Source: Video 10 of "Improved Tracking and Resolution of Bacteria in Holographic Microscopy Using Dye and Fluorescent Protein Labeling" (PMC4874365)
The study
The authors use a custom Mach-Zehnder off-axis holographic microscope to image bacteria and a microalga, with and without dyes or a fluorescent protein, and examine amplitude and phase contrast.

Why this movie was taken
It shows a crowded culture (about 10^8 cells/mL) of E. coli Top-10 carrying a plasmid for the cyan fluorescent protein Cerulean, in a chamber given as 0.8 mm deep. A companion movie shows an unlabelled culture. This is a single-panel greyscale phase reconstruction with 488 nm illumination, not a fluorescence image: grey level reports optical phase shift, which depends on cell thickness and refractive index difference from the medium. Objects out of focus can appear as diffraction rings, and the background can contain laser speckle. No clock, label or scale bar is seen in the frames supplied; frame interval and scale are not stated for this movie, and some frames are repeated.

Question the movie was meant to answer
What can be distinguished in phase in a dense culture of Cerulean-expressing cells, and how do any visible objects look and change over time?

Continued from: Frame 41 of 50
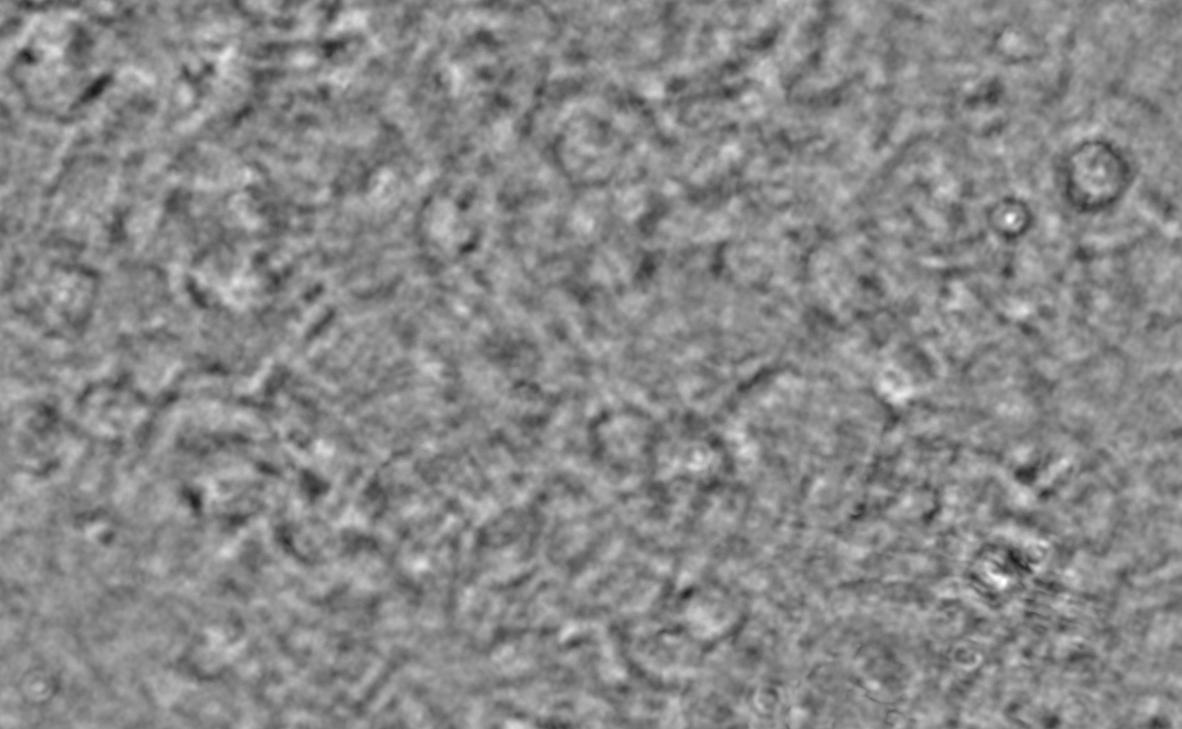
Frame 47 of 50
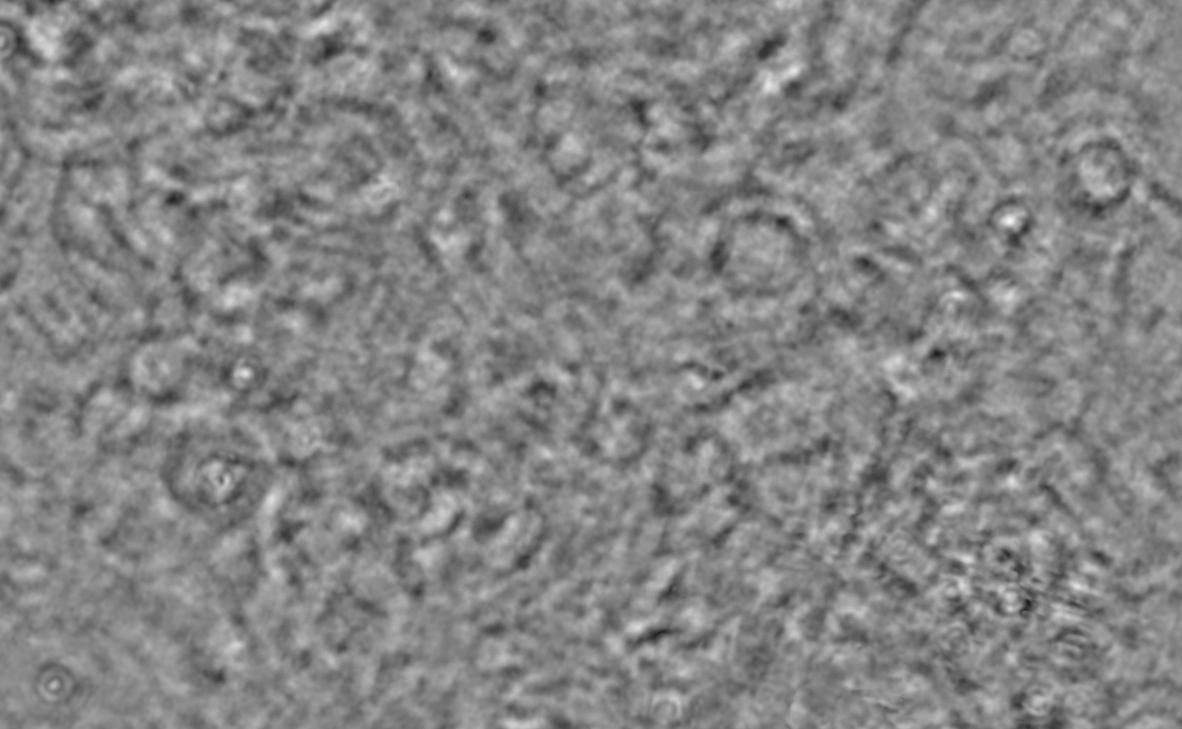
The bacteria are still changing depth or tilt one at a time, and the turnover is now strongest on the left. There, a small bright-centred cell comes into focus by frame 44 and holds its place. Just below it, a broader ringed body gains a sharper, brighter core by frame 47, either one cell nearing focus or two overlapping in depth. A small ringed body beside them, a bright fleck at frames 41 and 42, is crisp only at frame 45 and faint by frame 47.

Elsewhere, the wide ring right of centre grows clearer again, probably the same cell seen there before and still out of focus. The central cell returns as a compact dark body at frame 45 and weakens by frame 47, while the pair below mid-field loses definition. The upper-right ringed cell stays but its rim weakens; its smaller neighbour loses its rim at frame 44 and partly regains it, consistent with wobble.

The small lower-left ringed body sharpens and creeps inward by about one ring radius, as a slowly drifting cell or particle would. The oblique bars break up by frame 42 and are gone by frame 44, so they give no lasting rod evidence. No clear swimming run or division appears.

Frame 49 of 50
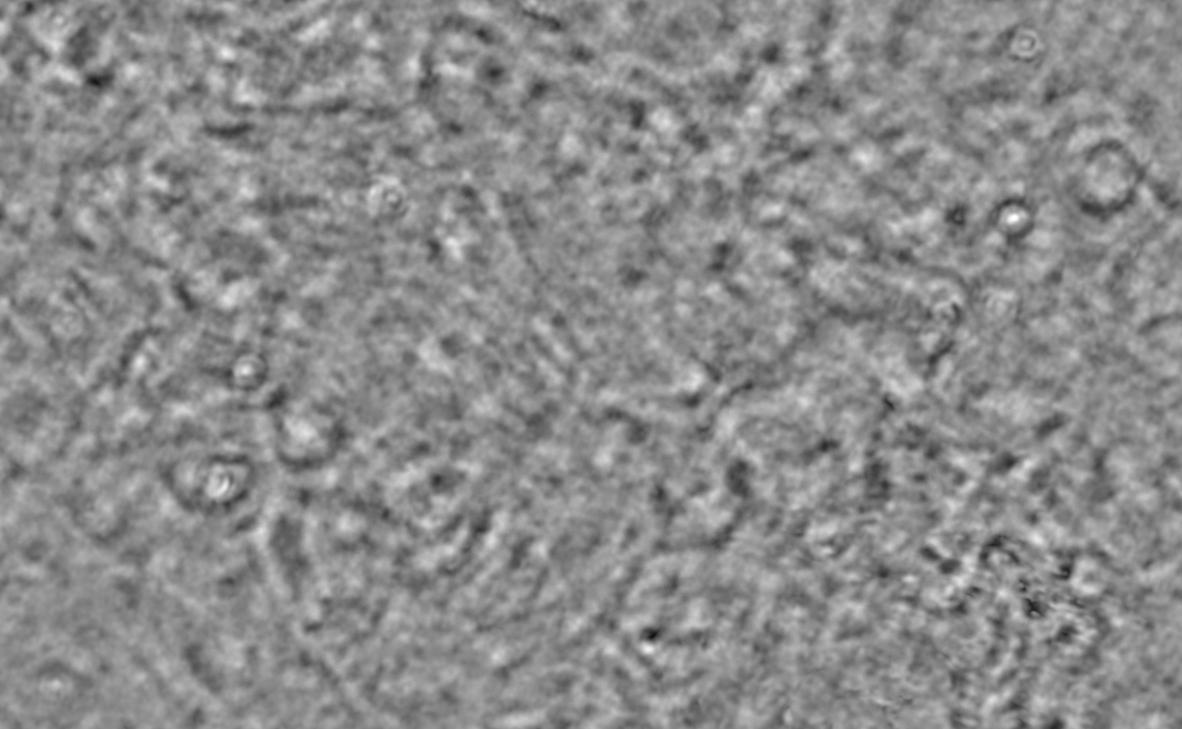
The bacteria keep shifting depth or tilt individually, and the left-hand group shows it best. Beside the two cells described there, a third candidate emerges from a faint bright patch into a dark-rimmed body by frame 49, without obvious travel. It lies where the small ringed body was crisp at frame 45, so it is probably the same cell changing focus. The small bright-centred cell above it barely moves as its core dims and its rim grows clearer. The broader body below keeps its place while its outer ring tightens around a divided bright core. That could be a tilted rod or two overlapping cells, but it is not evidence of a septum.

At the upper right, the ringed cell's centre evens out while its smaller neighbour gains a crisp rim, again opposite to any shared focus change.

The wide ring right of centre breaks up at frame 48, but its arcs keep their place and size through frame 49. It still reads best as one cell far from focus, crossed by scattered light from others. The lower-left ringed body blurs abruptly to a faint patch, leaving its identity as a cell uncertain. No swimming run or division is seen.

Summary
The system is a dense suspension of E. coli whose cytoplasm, rich in protein, ribosomes and nucleic acid, delays light more than the medium does. Light scattered by cells at many depths overlaps and probably makes most of the mottled texture. That texture renews itself in place, without a common flow: neighbouring distinct frames correlate at about 0.7, frames 20 distinct images apart hardly at all. Fixed speckle is therefore a minor part, apart from a fringe band at the lower right. Only 36 of the 50 frames are distinct and there is no clock, so times are frame numbers.

Candidate cells changed depth or tilt independently. The central one went from spot to ring (frames 5–10), back to a compact body (14), to a weak ring (29), to a compact body (35), to a trace (41) and back to a compact body (45). It also travelled more than its own width by frame 16 and returned by about 39–45. The ringed cell at upper right appeared around frames 17–18, broke up by 29, re-formed by 33 and persisted to 49, drifting outward and widening. Its smaller neighbour gained a rim by 41 and stayed in place. A wide ring right of centre came and went from frame 8 to 49. A compact body entered focus at lower right at 37, and a left-hand group became distinct during 44–49.

Brownian motion and tilting, with some cells perhaps held at a surface, best explain this. No sustained swimming, division or lysis was seen.

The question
The movie answers it partly. A minority of discrete bodies stand out from the mottled phase pattern, as compact spots, bright-centred bodies or rings (frames 1, 16, 24, 38 and 49). They appear, fade and change pattern on separate schedules, mostly moving sideways by about their own width or less, consistent with free or loosely held cells wandering through focus.

Most of the population cannot be resolved, and no cell shows a reliable rod outline, septum or internal structure. The oblique bars at frame 41 were gone by 44. Some rings may be particles or optical features. Cerulean cannot be detected in phase alone. Another dense recording from the study, probably the unlabelled companion, shows a similar mottle that changes at a similar rate per frame, so the texture need not come from Cerulean; a matched comparison is still needed.

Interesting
The upper-right ring creeps outward by about one radius and widens by roughly a fifth between frames 17 and 49, while its smaller neighbour hardly moves from 41 to 49. The first may be a free cell drifting slowly away from focus and the second tethered, perhaps by fimbriae or nonspecific adhesion. Confidence is low to moderate. Tracking both in three dimensions, with gentle flow and a fimbria-deficient strain, would test it.

No clear swimming run appears, although some small ringed bodies come and go between frames. The cells may be largely non-motile, as some laboratory strains such as JM109 are (PMC8755817), or swimmers may be missed by the frame rate. Confidence is moderate for the cells that can be followed and low for the population. Faster timed recording beside killed cells and a motile strain would separate these.

The close pairs below mid-field (frames 16 and 41) and the divided core at left (49) could be dividing cells, but overlap in depth is likelier. Confidence in division is low. Numerical refocusing with membrane-dye fluorescence would show whether a septum exists.

